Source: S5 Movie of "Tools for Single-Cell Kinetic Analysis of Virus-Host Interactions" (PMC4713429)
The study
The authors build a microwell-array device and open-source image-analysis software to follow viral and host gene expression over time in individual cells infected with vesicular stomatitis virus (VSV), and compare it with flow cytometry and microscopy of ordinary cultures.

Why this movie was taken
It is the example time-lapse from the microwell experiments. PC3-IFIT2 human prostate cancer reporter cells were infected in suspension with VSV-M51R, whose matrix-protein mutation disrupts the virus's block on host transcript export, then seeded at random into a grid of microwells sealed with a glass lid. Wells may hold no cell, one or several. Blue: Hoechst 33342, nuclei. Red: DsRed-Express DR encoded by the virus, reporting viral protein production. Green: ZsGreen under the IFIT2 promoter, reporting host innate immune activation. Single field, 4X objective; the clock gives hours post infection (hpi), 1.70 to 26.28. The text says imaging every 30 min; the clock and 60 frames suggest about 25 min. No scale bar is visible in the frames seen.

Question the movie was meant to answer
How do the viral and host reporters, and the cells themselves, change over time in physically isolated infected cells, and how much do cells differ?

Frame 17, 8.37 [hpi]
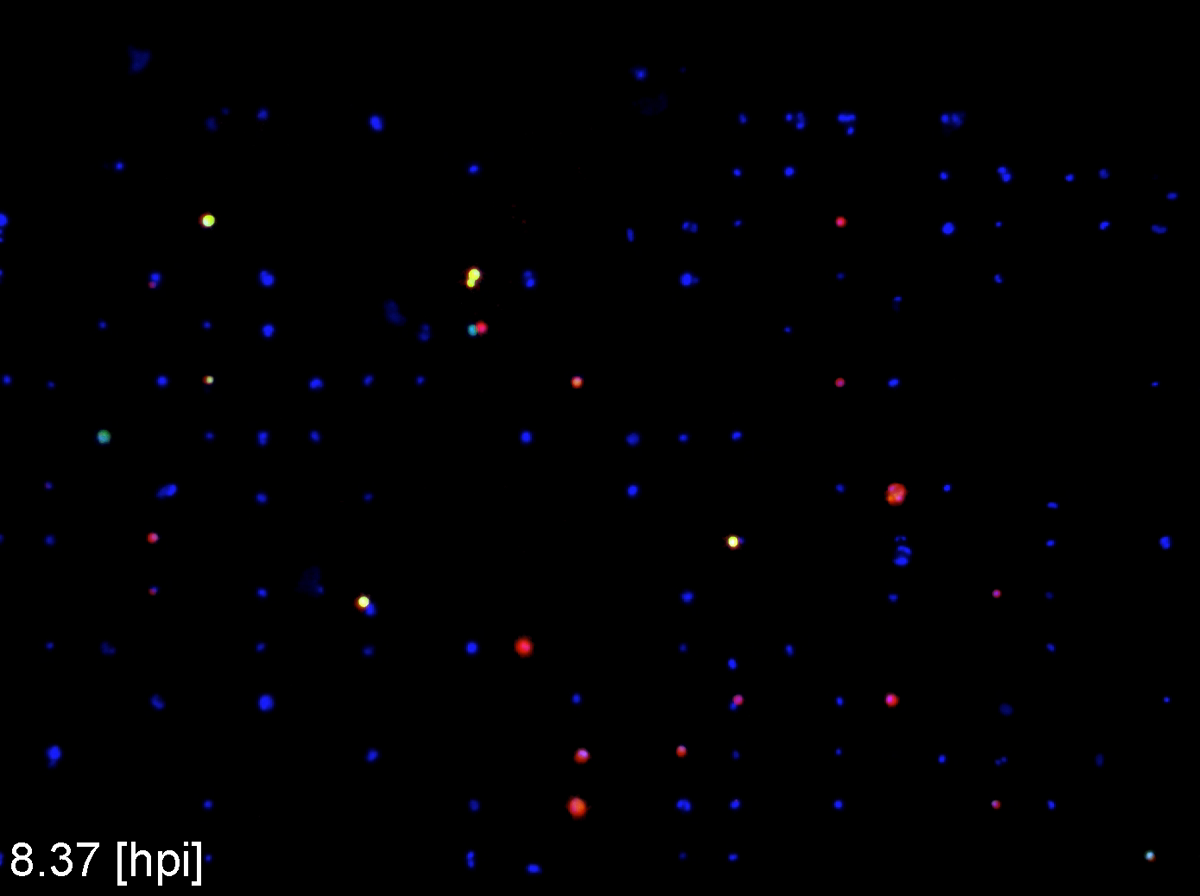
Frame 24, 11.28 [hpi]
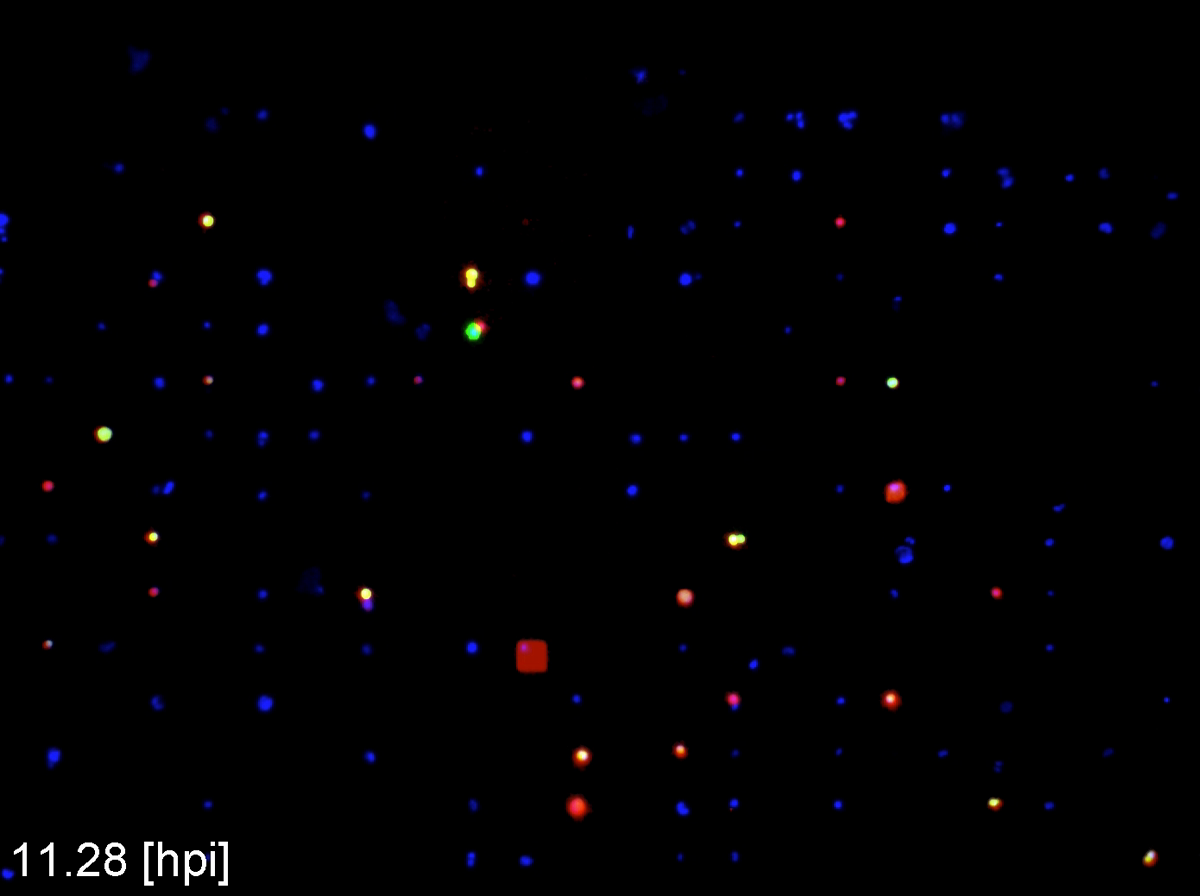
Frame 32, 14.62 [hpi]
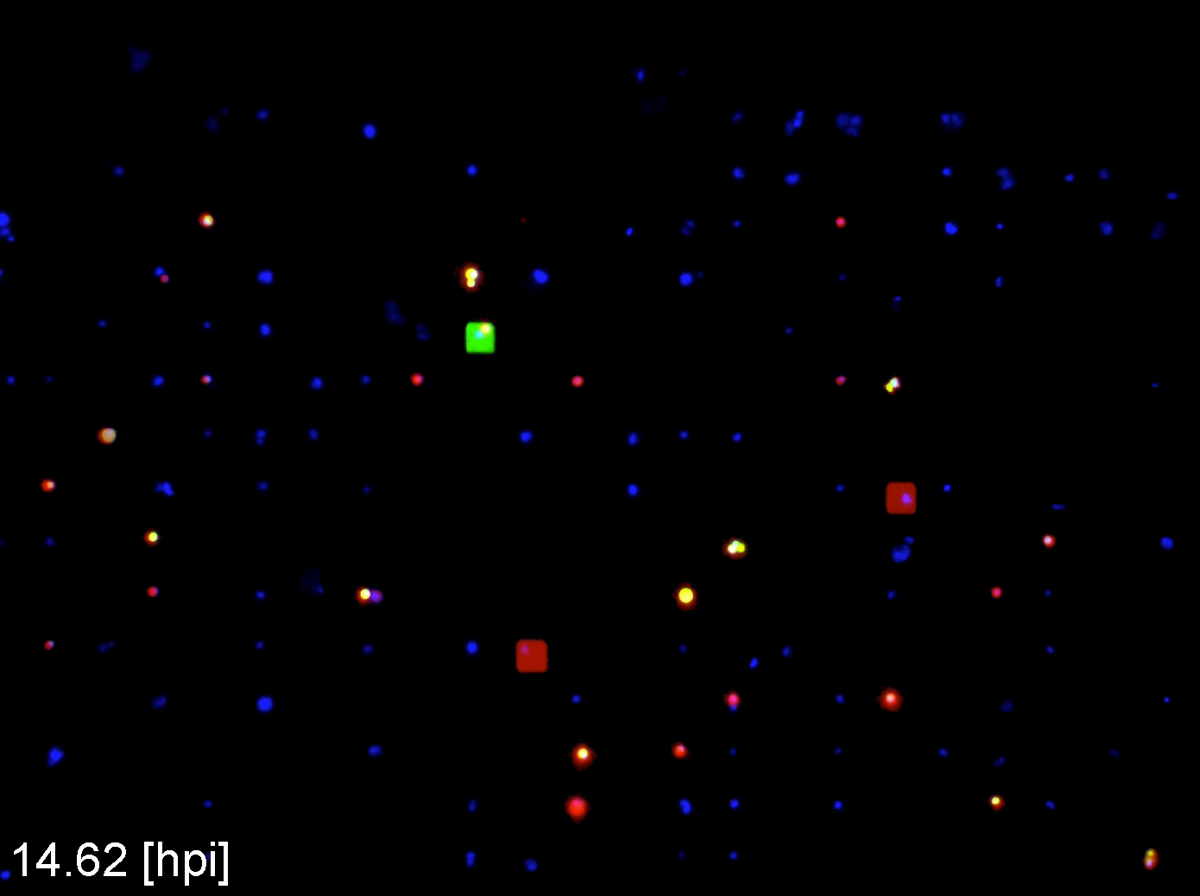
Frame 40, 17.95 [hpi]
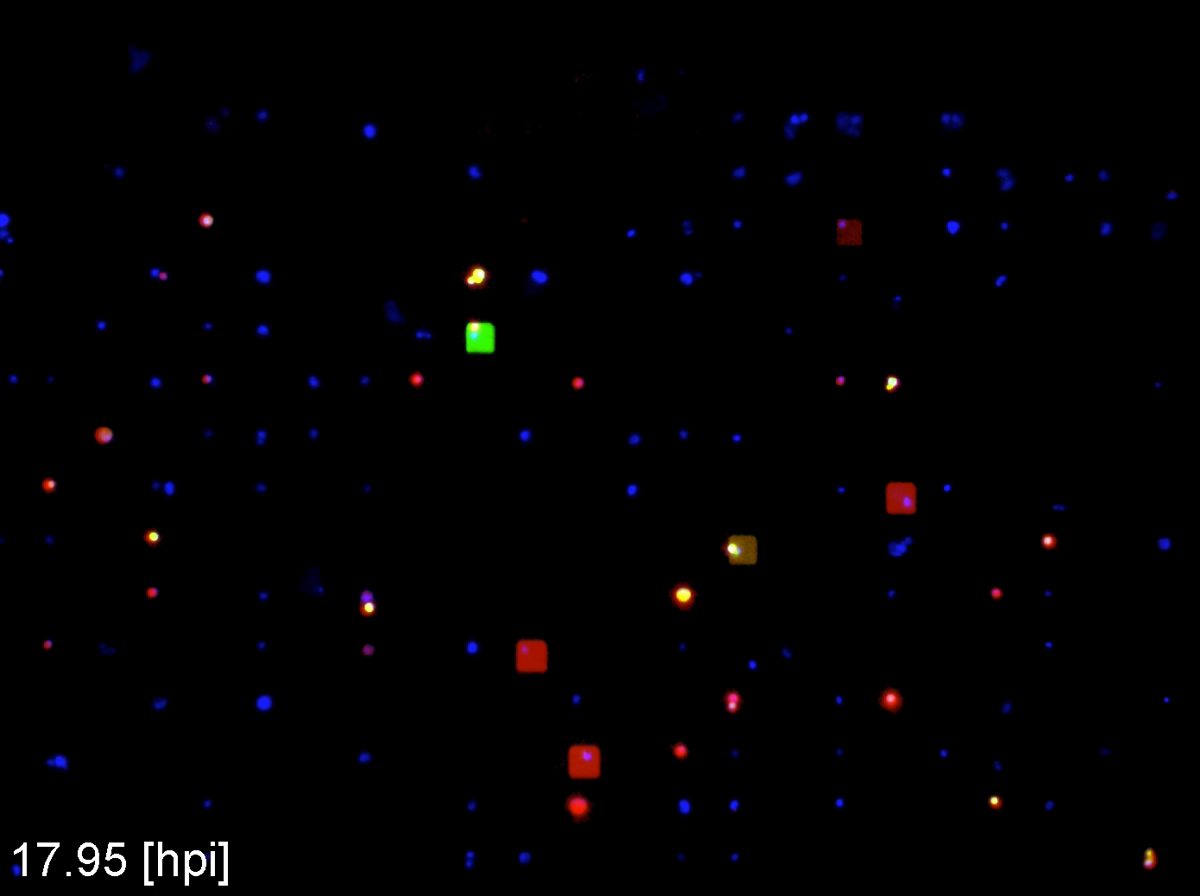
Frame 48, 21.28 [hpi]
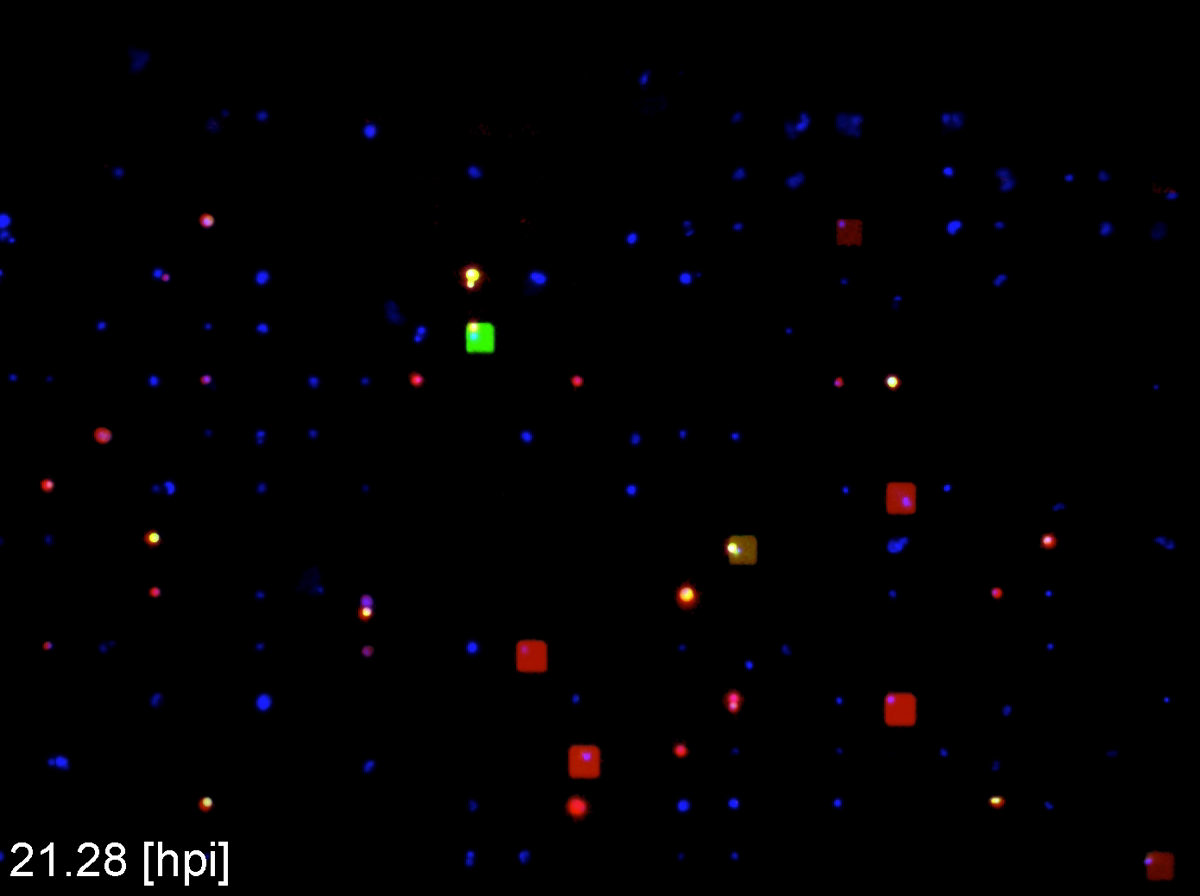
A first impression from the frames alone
Infected cells lose the host reporter while keeping a destabilised viral reporter. Frames: ZsGreen falls well below its peak while DsRed changes little, and ZsGreen released into a lysed shared well stays steady. Knowledge: the DR tag promotes proteasomal degradation, so steady DsRed in a living cell normally needs continued synthesis. Untagged ZsGreen is usually long-lived, and the background does not say whether this ZsGreen is tagged. Inference: these cells seem to keep making viral protein while no longer replacing, or actively removing, host protein. A failed proteasome could hold DsRed constant but would not explain degradation of ZsGreen. This suggests residual selective host shutoff despite M51R, or a pulse of IFIT2 transcription that ends while viral expression continues.

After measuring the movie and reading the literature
Half the infected cells dim their alarm reporter
In about half of the virus-infected cells that light up both reporters (11 of 22 in this movie), the green antiviral-response reporter fades well below its peak while the red viral reporter falls much less; one example is already plotted in the paper, and the cause has not been tested.

Cause is untested here: the available data contain no interferon-only decay, reporter mRNA or new-protein measurement. What follows separates what is seen from what is inferred.

Seen. Of 22 truly double-positive regions in the movie, 11 lose at least 44% of peak green before any lysis, including both first green cells (end/peak 0.24 and 0.05) and the large central cell (0.55). Red stays at 0.81 or more of its value at the green peak in 10 of these 11; the exception loses red abruptly at about 22 hpi, after its green fell. Against the red maximum, only 7 of 11 stay at 0.8 or above. Four of 22 fall weakly and seven hold their green, six of them with some clipped frames. Five other apparently green regions are red bleed-through.

The movie exaggerates red constancy. Red sums jump 1.84-2.72-fold at lysis in four of four unclipped wells, so the display is compressive. I therefore followed dots in the calibrated scatter movie S7. Green fell faster than red in 27 of 29 trackable cells, with median green half-life 16.7 h and flat red; only 13 of 29 showed a large divergence, and these dots are a biased tenth of the population. Mean green of all double-positive cells falls just 18% (Fig 7, a check, shows a similarly small fall), and in dense cultures mean green rises from 12 to 18 hpi (Fig 6). The fade thus belongs to a subset.

Bleaching is unlikely, as rates differ several-fold under one lamp and unclipped lysed wells show little or no loss. The brightest 'steady' lysed well is clipped and proves nothing.

Inferred. Green production probably ends and the protein is turned over; the paper says reporter degradation is rapid and well-matched. Flat red may mean continued viral synthesis, or a sick cell that no longer degrades it. Of three trackable red-negative, green-positive dots, two faded and one rose, so a virus-specific cause is neither shown nor excluded. M51R is reported to have delayed host shutoff (PMC6608984), but also to be defective in blocking host expression (PMC3460625).

The nearest known result is the source paper: Fig 8c plots green falling from about 1450 to 840 with red almost flat, without comment in the text. The fits in S1 Text cover the rise and lysis only. What remains new is the frequency in this movie and the spread of rates, a modest addition, so interest is low.

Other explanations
Probabilities overlap; the first two are versions of the best account.
1. Delayed or residual selective host shutoff with continued viral synthesis (first reader): about 0.2. For: M51R is said to show 'delayed kinetics of host shut-off' (PMC6608984); the one S7 red-negative dot did not fade. Against: M51R is described as defective in inhibiting host transcription, translation and export (PMC3460625); two S6 red-negative dots faded. Untested.
2. Both syntheses stop and red is simply not cleared in sick cells: about 0.3. For: red is nearly flat in S7; Hoechst rises and motion drops in some fading cells, e.g. (208,220). Against: other fading cells keep moving, e.g. (104,435), (48,644); the DR tag should make red the less stable protein (established knowledge). Untested.
3. Photobleaching as main cause: about 0.05. Cells under one lamp differ from 4.5 to over 20 h; lysed wells show little or no loss.
4. Slow leakage: about 0.1. Red would be expected to leak too, and falls much less.
5. Display compression and clipping as the whole cause: about 0.03. It exaggerates red constancy, but the divergence persists in calibrated S7 and Fig 8c.
6. Red bleed-through: makes five red-only regions look double positive and adds a floor to green; it works against the fall.

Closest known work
PMC4713429 (source, opened): nearest. Same system; Fig 8c plots green falling with red flat. What is left: how common it is (11 of 22 here) and how much rates differ.
PMC6608984 (opened, passages): VSV inhibits cell translation while viral translation proceeds; M51R has delayed shutoff kinetics. Bulk HeLa sequencing, not single-cell reporter decay.
PMC3460625 (opened, passages): M51R defective in inhibiting host transcription, translation and export; bulk biochemistry; speaks against strong shutoff.
PMC4984635 (opened, passages): same group's DsRed-Express-DR virus; no reporter decay in the passages found.
PMC5721924 (not opened, search hit): single-cell IFN-beta promoter GFP with influenza.
Ref 31 of the source, on reporter turnover, was not found.

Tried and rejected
My first draft counted 9 falling cells without a denominator, and listed two regions that are bleed-through only ((416,379), (153,592)) as weak fallers; a check corrects this. It also relied on one fading red-negative cell; the wider test found one that rose. Uniform bleaching and clipping as sole causes rejected. No single display curve conserved flux at lysis (gamma 1.15-6.2, log range 1.2-160), so movie half-lives are display values only. Before de-duplication S7 gave 32 tracks with a similar result. Hoechst and motion did not settle whether fading cells were alive. No reporter half-life found in ten searches.

